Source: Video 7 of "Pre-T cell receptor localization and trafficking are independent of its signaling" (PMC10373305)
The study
The authors rebuild complete preTCR or αβTCR complexes in HEK293T cells, a non-immune human line, and compare where the two receptors are located and how they move through the cell.

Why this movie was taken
It is part of an assay following αβTCR taken up from the cell surface. A live HEK cell transiently expresses αβTCR with GFP on the extracellular end of TCRβ (GFP not shown) and mScarlet-RAB11A, a marker of recycling endosomes. An AF647-labelled anti-GFP nanobody (Nb), which can enter cells only when bound to a receptor, was added 10 min before imaging. Left panel: Nb-AF647 (greyscale); middle: RAB11A (greyscale); right: overlay, Nb magenta and RAB11A cyan, overlap whitish. White arrows mark spots picked by the authors. Spinning-disk confocal, both channels recorded simultaneously at 14.7 frames/s; 20 frames, printed clock 0 to 1292 ms. Scale bar 5 µm.

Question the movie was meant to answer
How do the positions and movements of nanobody-labelled spots inside the cell compare with those of RAB11A-labelled vesicles over about a second?

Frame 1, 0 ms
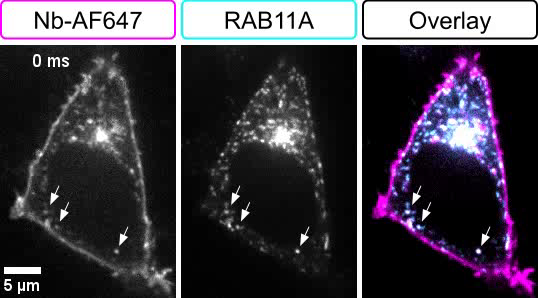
The αβTCR in this HEK cell is cycling between the plasma membrane and the interior, and ten minutes after nanobody addition some of it has already been taken up. The nanobody binds GFP on the extracellular end of TCRβ, so it reports receptor that is at the surface or came from it, not newly made receptor still on its way out. In other cells, internalised receptors pass through early endosomes and then go to lysosomes or back to the surface; RAB11A, a small GTPase, recruits effectors and motors that carry recycling vesicles, many of them gathered near the centrosome.

Nanobody now outlines the plasma membrane and its protrusions, where RAB11A is comparatively sparse. Inside, both markers are concentrated in a cluster beside the dark nucleus, probably the pericentrosomal recycling compartment, and RAB11A vesicles are scattered through the surrounding cytoplasm. The cluster is too dense and bright to show that individual carriers hold both. The isolated spots are better evidence: at the arrows, in the thin cytoplasm between nucleus and membrane, nanobody and RAB11A coincide, most clearly in the lone spot at the far right arrow. Neighbours could overlap by chance, so the test is whether both signals travel together over the next second.

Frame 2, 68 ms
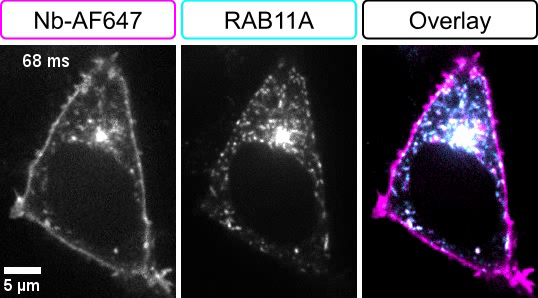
The carriers rattle in place over this 68 ms step rather than travel. Motors have been seen to carry RAB11-associated cargo on microtubules at about 1.5 µm/s in another cell type (PMC3120830), so even a driven vesicle would cover only about 0.1 µm, well below the roughly 0.5 µm width of the spots here. The lone vesicle near the far end of the nucleus shifts about 0.15 µm toward the nucleus, and the arrowed vesicle nearest the membrane in the left corner shifts slightly less, toward that membrane. In each, nanobody and RAB11A shift together, by more than the 0.03 to 0.04 µm jitter of stationary spots. The opposed directions rule out whole-cell drift, but one such shift cannot separate a motor step from diffusion or a loose tether.

The pairing weakens the idea that two unrelated vesicles were merely passing each other, and simultaneous recording rules out a timing offset between channels. It still cannot exclude separate vesicles sitting side by side. The pericentrosomal cluster and the surface receptor are unchanged, as expected, since uptake and recycling take seconds to minutes.

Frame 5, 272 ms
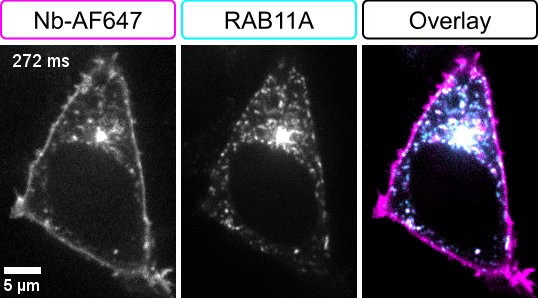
Most receptor-carrying vesicles are paused or tethered over these 204 ms rather than running on microtubules. At about 1 µm/s a carrier would cover roughly 0.2 µm, which is detectable, yet the lone vesicle near the far end of the nucleus stays within about 0.15 µm in both channels and drifts back over its earlier shift, as a loosely tethered vesicle would. The nanobody-positive vesicles at the nuclear shoulder and beside the pericentrosomal cluster also hold position, and so does a large body rich in both labels lying against the membrane near the cell's left corner.

Just inward of that body, one of the arrowed vesicles becomes a compact, prominent RAB11A spot by 204 ms, with weaker nanobody at the same place. It was already there at the start and has shifted by no more than about 0.15 µm, so it is more likely coming into focus than leaving its neighbours. Its RAB11A rises more than its nanobody, so a RAB11A vesicle overlapping it is also possible.

Continued pairing favours receptor and RAB11A sharing carriers, but nearly stationary vesicles cannot show co-transport.

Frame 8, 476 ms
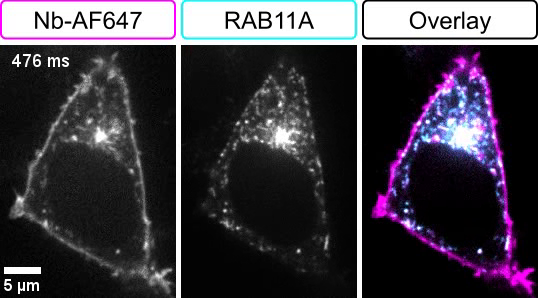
The lone receptor-carrying vesicle near the far end of the nucleus has begun to move. It stays put until about 340 ms, then travels roughly 0.3 µm toward the near side membrane by 476 ms, with nanobody and RAB11A shifting together. That averages about 2 µm/s, with large error over so short a path, so a brief motor-driven run is plausible, though one short step could also be diffusion or a tug from a tether.

The compact vesicle at the left corner steps about 0.2 µm the opposite way, toward the cell corner, mostly by 408 ms, then pauses; its weaker nanobody signal goes with it. Opposite directions rule out whole-cell or stage drift, and nanobody-bearing vesicles at the nuclear shoulder and beside the pericentrosomal cluster stay still.

Shared displacement is stronger evidence than shared position: it favours internalised αβTCR riding on RAB11A carriers, or at least on physically linked ones. Such short steps cannot tell whether they are returning to the surface.

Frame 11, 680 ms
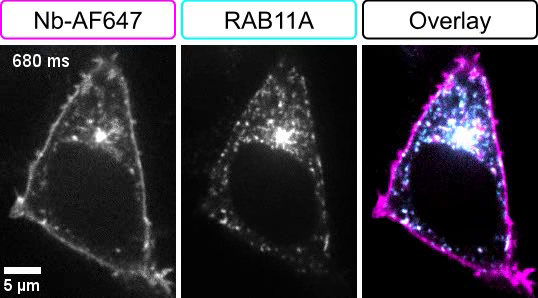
A receptor-carrying body begins to glide along the plasma membrane near the left corner. The large body rich in nanobody and RAB11A, which had lain against the membrane, gathers into a brighter, tighter mass and moves roughly 0.3 µm toward the corner by 680 ms, with both labels shifting and the corner membrane itself still. A carrier running just beneath the membrane would explain this, although the body is not resolved into single vesicles.

The compact vesicle inward of it edges about 0.2 µm the same way. A RAB11A-bearing neighbour on its pericentrosomal side vanishes at 612 ms, probably out of focus; a faint spot on its nuclear side was there all along.

The lone vesicle near the far end of the nucleus creeps 0.15 to 0.2 µm toward the nucleus and dims in both labels by 680 ms, while the nuclear-shoulder vesicle does not dim comparably. It is probably leaving the focal plane rather than bleaching.

Beside the pericentrosomal cluster, a double-labelled structure draws out into a thin rod, from about 1.3 to 1.9 µm long by 544 to 612 ms. It may be a recycling tubule: elsewhere, RAB11A tubules carrying internalised transferrin extend from the perinuclear region (PMC9081326). A row of vesicles could look the same.

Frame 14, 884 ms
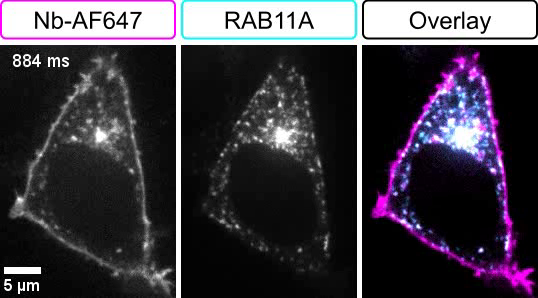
The receptor-rich body at the left corner keeps gliding along the plasma membrane, by another quarter of a micrometre or so at about 1.2 µm/s. Nanobody and RAB11A move together and both dim, probably as it shifts in depth, and a fainter double-labelled spot that did not move is left behind. Steady movement in one direction suits motor-driven transport better than the rattling elsewhere.

Near it, the arrowed vesicle closest to the membrane starts to leave, shifting 0.15 to 0.2 µm toward the nucleus between 816 and 884 ms in both labels. The compact vesicle stays within about 0.15 µm but loses nearly half its RAB11A signal, and some nanobody, by 884 ms.

The lone vesicle near the far end of the nucleus makes a short step of about 0.15 to 0.2 µm toward the side membrane by 748 ms, then holds. Its RAB11A partly recovers and its nanobody slightly, which fits a dip in focus, since bleaching or lost cargo would not reverse. The rod beside the pericentrosomal cluster shortens back toward a compact spot.

The two markers do not match everywhere. Some vesicles are mostly RAB11A, and a patch between the cluster and the side membrane is mostly nanobody. It may be receptor in early endosomes, but no marker here tests that.

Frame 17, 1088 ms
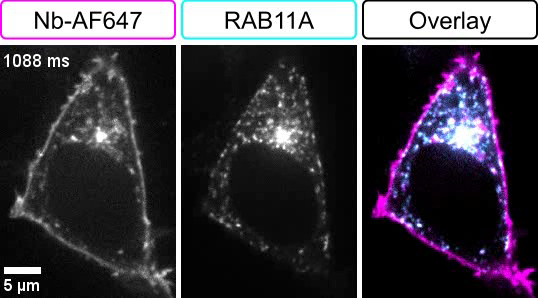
Three receptor carriers are now moving in different directions, each with both labels. The lone vesicle near the far end of the nucleus steps about 0.3 µm toward the nearby protrusion-bearing corner, mostly after 1020 ms. The arrowed vesicle near the left-corner membrane continues inward, moving about 0.25 µm toward the nucleus, and then stops; it brightens somewhat from 952 ms, perhaps because it also rises in focus. The receptor-rich body keeps gliding along the membrane toward the left corner, by about 0.3 µm.

The short steps fit a motor that intermittently engages a microtubule, though confined diffusion or a moving tether could also produce them. The gliding body is harder to explain that way, because it keeps one direction. Inward and corner-directed movement side by side shows that carriers near the membrane are not all heading outward, and no receptor is seen reaching the surface.

The lone vesicle loses about a third of its RAB11A signal and less of its nanobody by 1088 ms, probably a focus change. The compact left-corner vesicle has faded too far to follow. The nuclear-shoulder vesicle stays put, and the pericentrosomal cluster and surface receptor are unchanged, arguing against whole-cell drift.

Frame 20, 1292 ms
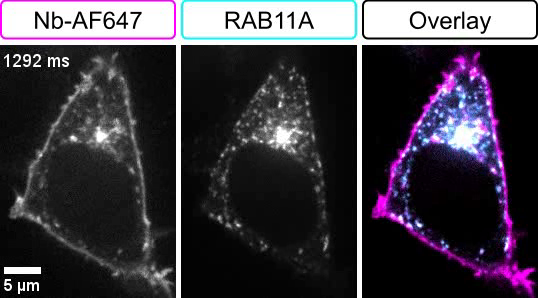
The receptor-rich body at the left corner completes the only sustained run in the movie. It glides about another 0.3 µm and has now covered roughly 1 µm along the membrane since 612 ms, at about 1.5 µm/s with nanobody and RAB11A together. That is near the mean speed of RAB11-associated viral cargo on microtubules in another cell type (PMC3120830), so a motor is probable, though neither tracks nor motors are labelled.

The other carriers are paused. The lone vesicle slips back about 0.15 µm by 1156 ms and then rattles in place; both labels dim, and only RAB11A partly recovers by 1292 ms. The arrowed vesicle that moved inward and the nuclear-shoulder vesicle hold still. In a RAB11A-rich group against the membrane between these sites, the member nearest the nucleus brightens from 1224 ms with faint nanobody. The group already consisted of separate spots, so this is not fission; refocusing is likelier.

Wherever isolated spots moved, both markers moved together, and about three-quarters or more of RAB11A spots outside the dense cluster carry nanobody, against about a third expected by chance. Internalised αβTCR therefore very probably rides on RAB11A carriers. Attached vesicles remain possible, and no fusion with the surface was seen, so the receptor's return is untested here.

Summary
Nanobody marks αβTCR that is at the surface or was taken up from it, and RAB11A marks recycling endosomes. Ten minutes after labelling, receptor lines the plasma membrane and fills a juxtanuclear, probably pericentrosomal, cluster alongside RAB11A. Scattered vesicles carry both markers. Over 1.3 s this overall layout stayed stable, as expected when uptake and recycling take seconds to minutes.

Most carriers paused or rattled by 0.1 to 0.2 µm. The lone double-labelled vesicle near the far end of the nucleus stepped roughly 0.3 µm between 340 and 476 ms, made smaller shifts up to 748 ms, stepped again between 1020 and 1088 ms, then slipped back slightly, ending about 0.55 µm from its 272 ms position. It dimmed near 680 ms and again after 1020 ms, probably through focus. A compact left-corner vesicle moved the opposite way until about 680 ms, then faded. An arrowed vesicle near it moved about 0.4 µm inward between 816 and 1088 ms. The one sustained run was a larger receptor- and RAB11A-rich body, which glided about 1 µm along the membrane toward the left corner from 612 to 1292 ms at about 1.5 µm/s. Motor transport probably explains that run; the short steps could be brief motor engagement or confined diffusion.

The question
Internalised αβTCR and RAB11A often occupy the same spots, and where spots could be followed, they moved together. The lone vesicle (272, 476, 748, 884 and 1088 ms) and the inward-moving arrowed vesicle (816 to 1088 ms) show this best. The gliding body shows it over the longest path, but is not resolved into single vesicles and overlaps surface nanobody. The compact left-corner vesicle is weaker support (272 to 680 ms). Their different directions exclude whole-cell drift, and simultaneous recording excludes a timing offset. Outside the dense cluster about 77 to 88% of RAB11A spots carry nanobody, against about a third expected by chance. Overlap is still incomplete: some vesicles are mostly RAB11A and a few patches mostly nanobody.

The movie answers clearly for these few carriers but only partly for the cell. Few spots are trackable, most steps are short, the cluster is unresolved, and attached vesicles remain possible. Return to the surface was not seen.

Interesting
First, a nanobody-rich patch between the pericentrosomal cluster and the side membrane has little RAB11A throughout, whereas a bright nanobody spot on the cluster's other side, at the nuclear edge, carries both. The patch could be receptor in early endosomes or heading for lysosomes. I am fairly sure of the mismatch, unsure of its identity. RAB5, EEA1 or LAMP1 co-labelling with a nanobody chase would test it.

Second, there may be recycling tubules. An elongated RAB11A structure about 2 µm long lies along the side membrane near the protrusion-bearing corner, with nanobody brightest over part of it; it looks continuous at 272 ms and beaded from about 816 ms. A double-labelled rod beside the pericentrosomal cluster lengthened to about 1.9 µm by 544 to 612 ms, then shortened. Either could be a row of vesicles. Super-resolution imaging, or TIRF of the basal membrane with a pH-sensitive receptor tag, could show their shape and whether such structures fuse.

Third, the juxtanuclear cluster already holds abundant nanobody at ten minutes, suggesting rapid inward delivery. Its presence is certain, its route is not. In the companion RAB5A movie, internal nanobody is sparse at 1 min and gathered beside the nucleus by 6 to 11 min. Imaging from nanobody addition, with a centrosome marker and nocodazole or dynein inhibition, would test this and whether the gliding body needs microtubules.

